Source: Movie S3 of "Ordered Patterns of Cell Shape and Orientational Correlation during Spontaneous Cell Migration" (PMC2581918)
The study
The authors film single Dictyostelium discoideum cells moving without any chemoattractant, in the vegetative state (grown in rich medium) or the starved state (6 to 7 h without nutrients). They measure the distance from the cell's centroid to its edge in every direction over time, and test what PI3-kinase and PTEN do in shape change and movement.

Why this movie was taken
It is one of the example recordings of untreated wild-type (AX-2) cells in the vegetative state. A single cell, in phosphate buffer at low density, lies on an agar surface at room temperature (22 °C). Imaging is phase contrast with a 20x objective, in one panel; there is no fluorescent marker, so grey levels are only optical contrast. The paper gives one image per second for 500 to 600 s. The file has 600 frames but only about 300 distinct ones, so the exact time per frame is unsure. No clock or scale bar is printed.

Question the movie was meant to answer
How does the outline of a vegetative cell change over time without external cues, and does the cell move as it does so?

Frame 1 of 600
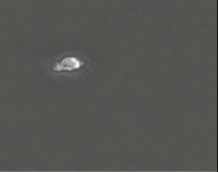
A lone vegetative Dictyostelium amoeba has to generate its own asymmetry here, because no chemoattractant gradient tells it where to build a front. From other work, such cells crawl by polymerising branched, Arp2/3-nucleated actin under the membrane to push out pseudopods, while myosin II contracts the cortex at the sides and rear. PI3-kinase makes PIP3 at active edges and PTEN removes it elsewhere, which helps set where protrusions form, although cells can move without this loop. Growth-phase cells respond weakly to cAMP and are usually less stably polarised than starved ones. The movie therefore asks whether the outline changes in an ordered way or at random, and whether those changes carry the cell anywhere.

At the start the cell is already asymmetric. A thick, domed body, strongly refractile in phase contrast, holds most of the cytoplasm, and its mottled interior probably reflects vacuoles and other organelles. A thinner, lobed extension with small knobs leaves one end, and a short, faint point projects from the opposite end. The cell is thus elongated, with projections at both ends of its long axis. Either could be a growing pseudopod or a retracting tail; one frame cannot tell which, nor whether the cell is moving.

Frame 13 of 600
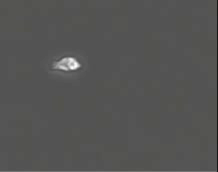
The cell draws in one end while spreading the other, the first hint of which end is the front. The small point beyond the domed body shortens and merges into a blunt, tapering end that shifts inward. Opposite it, the knobbed extension fills out into a thin wedge continuous with the body, and its faint edge holds its place or gains very slightly. The cell is therefore a little shorter, with its mass shifted only slightly toward the wedge.

Probably myosin II contraction retracts the pointed end, while actin polymerisation and cytoplasm pushed forward fill the wedge. Retraction exceeds the advance, so this is mostly remodelling and not yet clear migration; the point could also be a failed pseudopod rather than a tail. Inside the thick end, the contrast rearranges into a ring around a darker centre, possibly a vacuole or the nucleus, though without a marker it cannot be identified.

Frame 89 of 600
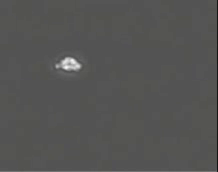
The cell tries one protrusion after another at the wedge end and then withdraws, so it reshapes without travelling. The wedge first thins and shrinks back a little; a faint knob then appears at its upper edge and fills out, so that the end becomes blunt again. A small point next emerges at the lower corner of the same end, a thin sheet spreads beside it, and together they become a blunt, finger-like pseudopod with a dim centre. The pseudopod narrows at its base and finally shortens to a small knob on a thin neck. Meanwhile the opposite end becomes blunter and broader, edging out only slightly, and the body stays almost in place.

This weakens my earlier reading of the wedge as a front: that end has now retracted twice. Probably actin assembly pushed the pseudopod out, then faded or failed to hold the agar, letting cortical tension and myosin II pull it back. The dim centre could be a shallow cup or simply a thin patch. The knob could instead be the start of a tail if the broader end takes over, but its advance is too small to tell. Protrusion returning to the same end suggests some memory of the long axis, without a settled front. The ring-like interior also rearranges, consistent with moving cytoplasm.

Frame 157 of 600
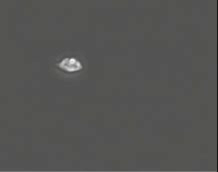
The cell now protrudes at both ends of its long axis, then withdraws both, so it still has no lasting front. The knob first widens instead of vanishing, and its neck fills until it rejoins the body as a wedge; my earlier reading of it as a spent pseudopod was premature. That wedge then thins to a point and is mostly drawn in.

The opposite end meanwhile forks into two small projections, which appear to join around a dark spot that shrinks as the end tapers. This resembles a macropinocytic cup closing: axenic AX-2 cells drink medium through PIP3-rich, actin-driven ruffles. Two pseudopods merging over a gap would look similar, and without a fluid marker uptake is unproven.

The cell ends compact and hardly displaced, probably because cortical contraction outweighed weak adhesion at either end. At its upper margin a broad refractile patch tightens into a round, bright-rimmed body. A contractile vacuole is possible in dilute buffer, but the body condenses rather than swells and is brighter than the cytoplasm, whereas the fluid-like gap at the forked end is dark; a surface bleb or thickened fold, or a dense vesicle, fits at least as well.

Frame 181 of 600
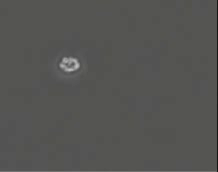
The cell has lost its long axis and pulled into a nearly round, compact form, a pause between protrusions rather than a step of migration. Its two tapered ends are drawn in one after the other, first the one beyond the bright body and then the pointed wedge end, while the centre of the cell hardly shifts. Probably actin assembly has died down at both ends, and cortical actomyosin tension now rounds the cell.

The bright-rimmed body at the upper margin fades early and almost in place, leaving smaller spots, with no dark hollow before or after. A contractile vacuole discharging could do this, since that is how Dictyostelium expels water in dilute buffer, but a retracting bleb or fold, or a vesicle moving out of focus, explains the brightness at least as well.

The remaining refractile material forms a lumpy ring around a darker centre, and a small knob stands out on the upper margin near the former wedge end. It could be a new protrusion or another vesicle; it is too small to mark a front.

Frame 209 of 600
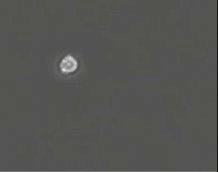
The cell is shifting its outline away from the old long axis and still not travelling. The small knob near the former wedge end first joins the upper margin as the notch between them fills, and this margin then rises into a blunt peak. The end opposite the wedge stays tapered for most of the interval and is drawn in last, leaving the cell slightly taller across its old axis, with its centre almost fixed.

Probably weak actin assembly pushes out the side while cortical tension retracts the old end, displacing cytoplasm toward the new bulge. Cortical rounding alone could produce much of this, so the peak is not yet a pseudopod. If it grows, my idea that the cell remembers its old axis weakens.

The whole body becomes more refractile and its dark centre fills in, consistent with a thicker, less spread cell, though a focus shift could contribute. The knob's merging favours a surface protrusion, but a vesicle beneath the membrane remains possible.

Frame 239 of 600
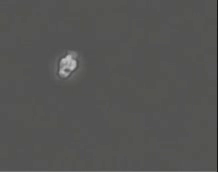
The cell breaks out of its rounded pause by building two pseudopods in sequence at nearly opposite sides, setting up a new long axis across the old one. The first leaves the lower margin as a faint, thin bulge, lengthens into a lobe and gradually becomes more refractile, though by the end it is still somewhat dimmer than the body. Probably actin assembly pushes out a thin, organelle-poor edge and cytoplasm then begins to flow in and thicken it. While this lobe is still filling, a second faint sheet spreads beside the upper peak and remains thin.

The peak has thus become a site of protrusion, which weakens my idea that the cell remembers its old axis. The second site starts before the first has matured, so they are rival fronts active together; with no clear retraction, the cell stretches and its centre barely shifts.

A dark oval forms where the lower lobe meets the body, as the notch between them fills. It could be fluid trapped by a closing macropinocytic cup, a simple fold, a thin patch of cell or a vacuole; without a fluid marker, uptake remains unproven.

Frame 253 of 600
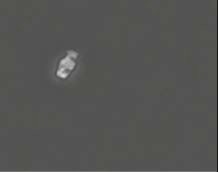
The cell keeps both new pseudopods and stretches along the new axis, so the two fronts still compete and neither carries it away. The upper sheet, barely visible before, becomes more refractile and flares into a broad-ended lobe on a narrower neck, although its outer edge hardly advances. It is thus mostly thickening, probably as cytoplasm follows actin into a thin edge. The lower lobe, which began earlier, completes the same sequence: it broadens into a blunt end, becomes as refractile as the body or more so, and edges slightly outward, while the flanks between them straighten.

The dark oval stays beside the lower lobe and becomes paler and less sharply bounded, without visibly rounding up or moving inward. That gives no support to a newly sealed macropinosome, though it does not exclude one. A second dark spot now lies in the notch at the base of the upper lobe, so both may be folds or thin regions where a protrusion joins the body; fluid caught beneath a curling ruffle would look similar.

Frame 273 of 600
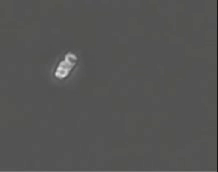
The cell remodels its upper pseudopod into a curved rim around a gap instead of extending it. The broad lobe becomes more refractile and curls into a hook, so that the notch at its base is now a distinct hollow, still apparently open toward one flank. Its outermost edge draws back slightly while the lower end gains a little, so the cell leans faintly toward the lower lobe without clear migration. This shape fits a macropinocytic cup, in which actin assembles in a ring around a patch rich in PIP3, but a pseudopod folding over as it retracts would look similar.

In the lower lobe, the dark oval first fades, then reappears as a smaller, rounder spot fully ringed by refractile cytoplasm and farther from the flank. This weakens my earlier reading of a surface fold and favours an internal vacuole, possibly a sealed macropinosome. Because the spot nearly disappears in between, it could also be a different vacuole coming into view.

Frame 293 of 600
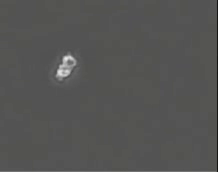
The cell closes its hooked upper pseudopod into a complete ring, the strongest sign so far of a macropinocytic cup. The free arm of the hook bends round until it meets the flank of the body, so the open hollow becomes a dark spot enclosed by refractile cytoplasm. In other work, a ring of actin around a PIP3-rich patch raises and closes such cups. Closure in outline does not prove that the membrane sealed: the cup may still be open above, or a pseudopod may have folded against the body and trapped a gap. A shrinking, inward-moving spot would favour uptake.

Meanwhile, the lower lobe's refractile end draws in slightly, and late in the interval a small, faint knob emerges from it, probably a new actin-driven protrusion, though a bleb is possible. An even fainter point appears beyond the ring. The lobe's round spot breaks into a narrow slit, weakening my reading of it as a stable sealed vacuole. Activity persists at both ends, so the cell still barely travels.

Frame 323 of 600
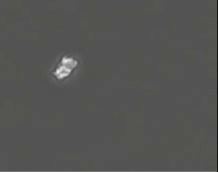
The cell loses the gap its upper ring had enclosed, which weakens my reading of the ring as a macropinocytic cup. The dark spot keeps its size at first, flattens a little as the cap above it thickens, and then gives way to a paler patch that persists inside a broader, flatter-ended lobe. The final change falls on a refresh of the compressed picture, so its true speed within the preceding dozen frames is unknown. A sealed macropinosome would usually stay visible as a vacuole, and this spot is not seen to move inward. More likely a thin, actin-driven sheet or inflowing cytoplasm filled the gap, although a cup roofed over by membrane could look similar.

At the opposite end, the faint knob thickens and merges into the lower lobe, which then blunts; late on, a small point emerges from its flank. Probably actin assembly has faded at one site and restarted beside it. The lobe's slit rounds up and narrows again, so it behaves like a deformable space or fold. As the notch between the lobes fills, the cell becomes more compact, still without clear travel.

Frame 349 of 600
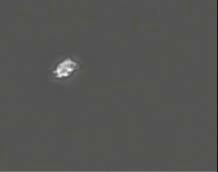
The cell shortens along its newer axis and begins to turn it sideways, so neither of its competing lobes has become a lasting front. The upper lobe loses its flat end and narrows through a rounded cap to a low peak, as the flank below it fills out. The lower end draws up toward the body. Probably cortical actomyosin tension retracts both lobes and pushes cytoplasm into the middle.

Actin activity seems to be shifting to the flanks. The small point on the lower lobe persists as a short knob but hardly lengthens, and a second stub becomes distinct beside it late on. On the opposite flank, a faint, thin rim appears at the very end, perhaps a new actin-rich sheet that cytoplasm has not yet filled.

The upper lobe's pale patch narrows and leaves a small dark spot near that rim. This gradual shrinkage makes late closure of a cup somewhat more plausible than I suggested, but a deforming fold fits equally well. The cell still barely travels.

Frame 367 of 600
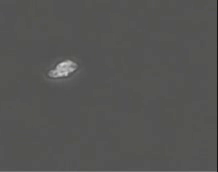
The cell turns its two tentative flank stubs into one broad pseudopod, giving it a clear new long axis. The stubs first lengthen slightly, then the space between them fills quickly into a faint, thin wedge. The tip then hardly advances, while the wedge rounds and thickens into a blunt lobe. Probably two neighbouring actin-rich sites joined under one membrane sheet, and cytoplasm then flowed in, as with the earlier lobes.

The old upper peak flattens into a smooth shoulder, consistent with cortical tension supplying cytoplasm to the new lobe. The thin rim on the opposite flank becomes less distinct as that end fills out, but it neither advances nor retracts clearly. The cell has therefore elongated, with its centre shifting only slightly toward the lobe; without rear retraction this is not yet a migration step.

A small dark spot remains inside the lobe where the stubs met. It could be fluid caught by a closing macropinocytic cup, an unfilled gap, or a vacuole. The body also looks less refractile, perhaps because it is spreading thinner, though focus could contribute.

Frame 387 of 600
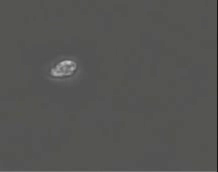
The cell gives up its newest pseudopod and becomes compact again, so this lobe joins the earlier fronts that failed to carry it away. The lobe's tip holds at first while its neck fills and its dark spot fades, then draws in clearly late on. The far end rounds early and barely advances as the lobe withdraws, so this is mainly shortening rather than a migration step. Probably actin assembly has died down in the lobe, and cortical tension now pulls it back into the body.

At the opposite end, the thin rim closes around a dark, round spot, which stays distinct for most of the interval, then narrows and nearly disappears almost in place. A contractile vacuole filling and discharging at the membrane fits this well, but so does a macropinocytic cup or fold that traps a gap and then collapses. The spot does not visibly move inward, so uptake remains unproven. The interior also rearranges into a refractile ring around a mottled, darker centre, as in the earlier rounded pause.

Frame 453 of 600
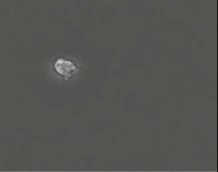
The cell completes its retraction, rounds up, and then starts two new protrusions on the side away from the old lobe, restarting its cycle without having travelled. The lobe shortens gradually into the body, and the last trace of it becomes a rounded shoulder beside a blunt, refractile block left standing on the upper margin. The cell then lengthens slightly along a new axis, tilted across the last one. Probably cortical tension absorbs the lobe while actin assembly restarts elsewhere.

The round spot at the far end, which had paled, darkens again in almost the same place before its outer rim breaks up. That weakens my reading of its fading as a contractile vacuole discharging, and favours a fold or an incompletely closed cup, although a refilling vacuole is possible.

The lower margin first sharpens into a small point; later this becomes a knob, and a faint, tapered projection appears on the neighbouring flank. Both reach beyond the earlier outline, so they look like outgrowths rather than remnants left by retraction. Like the paired stubs that merged before, they could join into one pseudopod, but have not done so.

A refractile ring around a darker centre sharpens during rounding and breaks up as protrusion resumes, so it probably reflects the compact shape and displaced organelles. Opposite the projections, a notch gives way to a small dark spot: a closing cup, fold or vacuole.

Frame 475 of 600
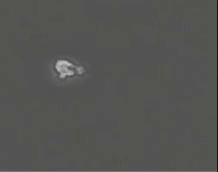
The cell commits most of its protrusion to one of its two new sites and drives out its longest reach in some time, while the other stays a stub. The faint flank projection first broadens as a thin sheet, then extends steadily. Its tip becomes refractile late and swells into a lumpy knob, joined to the body by a dimmer neck. Probably actin assembly pushed out a thin edge and cytoplasm then collected at the tip, leaving the neck thin.

The lower knob thickens but does not join its neighbour, as the earlier paired stubs did; it ends up farther from the growing pseudopod as the margin between them fills. Probably the leading site outcompetes it.

The far side of the body draws in slightly, so this could begin a step, but the bulk of the cell has hardly followed. A dark hollow opens where the pseudopod meets the body, perhaps a thin region, fold or cup. The earlier dark spot near the opposite margin disappears quickly, compatible with vacuole discharge or a collapsing fold.

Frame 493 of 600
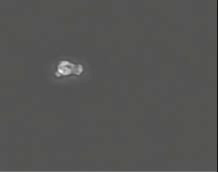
The cell stops extending its long pseudopod and broadens it into a blunt, flat-ended lobe, while its body edges slightly toward it. The pointed tip holds at first, then draws back as the sides of the lobe spread and its thin neck widens. Probably actin assembly shifts from one tip to a broader edge, and cytoplasm enters the neck, although the neck remains less refractile than the body. The far side of the body also draws in late, giving a slight hint of rear retraction, but because the front retreats too, the cell mainly shortens.

The lower stub pinches at its base into a small bead, which ends up at the rear corner, almost opposite the lobe. It now looks more like a trailing remnant than the rival front I proposed, though a bleb is possible. A strongly refractile spot forms near its base, perhaps thickened cortex or a vesicle. The dark hollow narrows to a slit that now lies within the body outline, compatible with a deforming fold or an internalised vacuole.

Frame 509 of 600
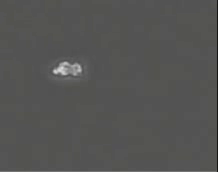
The cell re-extends the end I had called its rear, so it is again being pulled out between two opposed projections instead of completing a step. The small bead moves outward and toward the cell's long axis, its pinched base fills into a tapered neck, and its tip becomes strongly refractile. I was therefore wrong to favour a trailing remnant: this is more probably a site of renewed actin assembly, with cytoplasm entering behind it. A bleb is less likely, since the knob elongates gradually and its neck widens.

The opposite lobe thickens and becomes more refractile around its margin, while its outer edge draws back very slightly. Part of its dim interior becomes a dark spot ringed by refractile cytoplasm, which could be a macropinocytic cup, a vacuole or a thin patch left unfilled. The body between them loses refractility, probably because cytoplasm is redistributed toward both ends, though focus may contribute. The earlier slit becomes less distinct without moving inward, so uptake there remains unsupported.

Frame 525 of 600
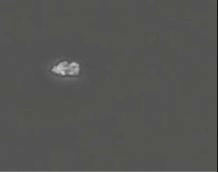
The cell turns its beaded projection into a broader wedge while the opposite lobe draws in, so for once slight advance and retraction point the same way. The bead first loses its separate, strongly refractile tip as its neck fills. The wedge then broadens, mainly on its upper flank, and its tip gains only a little ground. This supports renewed protrusion at that end: probably actin assembly spreads from a narrow tip to a wider, thinner edge.

The opposite lobe retreats farther than the wedge advances and becomes flat-ended, while the lower notch between it and the body fills. Probably cortical tension is pulling the lobe in and returning cytoplasm to the body. The cell therefore mainly shortens, its centre shifting slightly toward the wedge; this could begin a step, but earlier fronts failed after similar starts.

The dark spot in the lobe persists and shifts with it, so a transient unfilled patch is less likely, though a vacuole and a macropinocytic cup remain indistinguishable.

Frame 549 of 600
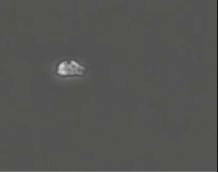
The cell makes its most step-like move in some time, but toward the lobe rather than the wedge. I was therefore wrong that the wedge might start a step: it draws in, blunts and becomes a smooth, strongly refractile rear. The flat-ended lobe instead sends out a point from its lower corner and then a faint one above it. Both lengthen, and the space between them partly fills late on. The two ends each shift by nearly a fifth of the cell's length, without clear stretching, but the centre of the outline moves only about a tenth of a length, because the new front is thin and slight while the rear is blunt.

Probably actin assembly restarts at the lobe's edge while myosin II contraction pulls in the wedge, piling cytoplasm into a thick rear. The forked front could be two pseudopods merging or a macropinocytic cup closing; a dark spot at its base fits either. The lobe's older spot, if it is the same one, stays almost in place as the margin advances past it, which favours an internal vacuole over a front-edge cup.

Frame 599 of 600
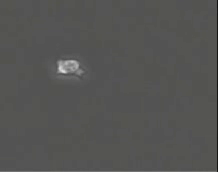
The cell abandons the forked front and rebuilds a pseudopod just below it, so my step-like move does not continue into steady migration. The fork's two points first merge into one taper and enclose the gap between them, which becomes a sharply ringed dark spot; the taper then draws in while the rear holds its place. The cell becomes compact and almost square as its upper notch fills. Only late on does a faint lobe leave the same side and widen into a thin wedge, reaching about as far as the lost front. Probably cortical tension absorbs the old front before actin assembly restarts nearby, which fits a short-lived memory of the active side.

The enclosed spot moves inward together with the retreating margin and loses more than half its area, mostly before the new wedge appears. Of the dark spots seen so far, it comes closest to a macropinocytic cup closing at its lip, as such cups do in other work (PMC7614961), and then shrinking inside the cell. Two pseudopods joining over a gap could trap fluid in the same way, and without a fluid marker uptake remains unproven. The rear also gains two small corners, weak protrusions or adhesion points. The recording thus ends with the outline still repeatedly remodelled but little sustained travel.

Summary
A vegetative Dictyostelium cell without external cues has to choose its own front. From other work, branched actin pushes out pseudopods while myosin II and cortical tension retract the rest; neither is labelled here. Times are frame numbers, because the seconds per frame are uncertain.

The cell starts elongated (frame 1), makes and withdraws protrusions at both ends (13–157), and rounds up (181–209). It then sends out two nearly opposite lobes across its old axis, the second starting before the first has filled (239–323), draws them in (349), builds a flank lobe (367) and loses that too (387–453). A long pseudopod (475) broadens, and the opposite end re-extends (509). Both ends then shift by nearly a fifth of the cell's length and its centre by about a tenth (525–549), but that front retracts before a neighbouring wedge forms (599). New lobes often appear as thin edges that thicken later, probably as cytoplasm flows in. Fronts arise repeatedly, but none lasts long enough to sustain travel.

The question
Partly answered. The outline alternates between elongated shapes, often with projections at opposed ends, and compact ones: length is about twice the width when stretched and only 1.2 times in the two rounded pauses (near frames 209 and 440). The long axis stays within about 20° for the first 160 frames, lies about 50° away by 209–323, swings back, and from about 450 lies mostly within some 20–30° of its first direction. So the axis persists for many frames, and with activity returning to a recent site (599) the changes do not look wholly random; but one turn and return, and two pauses, are too few to establish a rhythm. The cell moves only slightly: its centre ends about a tenth of a cell length from its start and never goes farther than about a quarter, while another untreated vegetative cell in the set travels about one cell length. Shape change is therefore not enough for sustained migration here. One cell cannot represent the vegetative state, and the movie does not test PI3-kinase or PTEN.

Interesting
1. Neighbouring projections merge into one pseudopod (349–367; 549–599), whereas another pair stays separate (475). Nearby actin sites may fuse while more distant ones compete. Both mergers leave a dark spot where the gap was, so a closing macropinocytic cup is the main alternative, most plausibly at 549–583, where the spot is ringed, moves in with the margin and shrinks. The merging is fairly clear, the mechanism a guess; LifeAct and PIP3 reporters with fluorescent dextran, and spacing measured over many cells, would test it.

2. Well-formed lobes retract without pulling the body along (367–387, 475–493). Weak adhesion to agar, or fading actin assembly, could explain this. Confidence in the failure is high, in the cause low. Traction-force or interference-reflection imaging on substrates of different adhesiveness, alongside an actin reporter, could separate them.

3. Rounded bodies near the margin fade almost in place, but not all alike. One is bright-rimmed and never dark (145–171), so a bleb or fold is at least as likely as a contractile vacuole. Another is a dark hollow that pales (385–387) and then darkens again (389–395), which argues against a single complete discharge. Confidence in any identity is low; dajumin-GFP, fluorescent dextran and changed osmolarity would distinguish them.

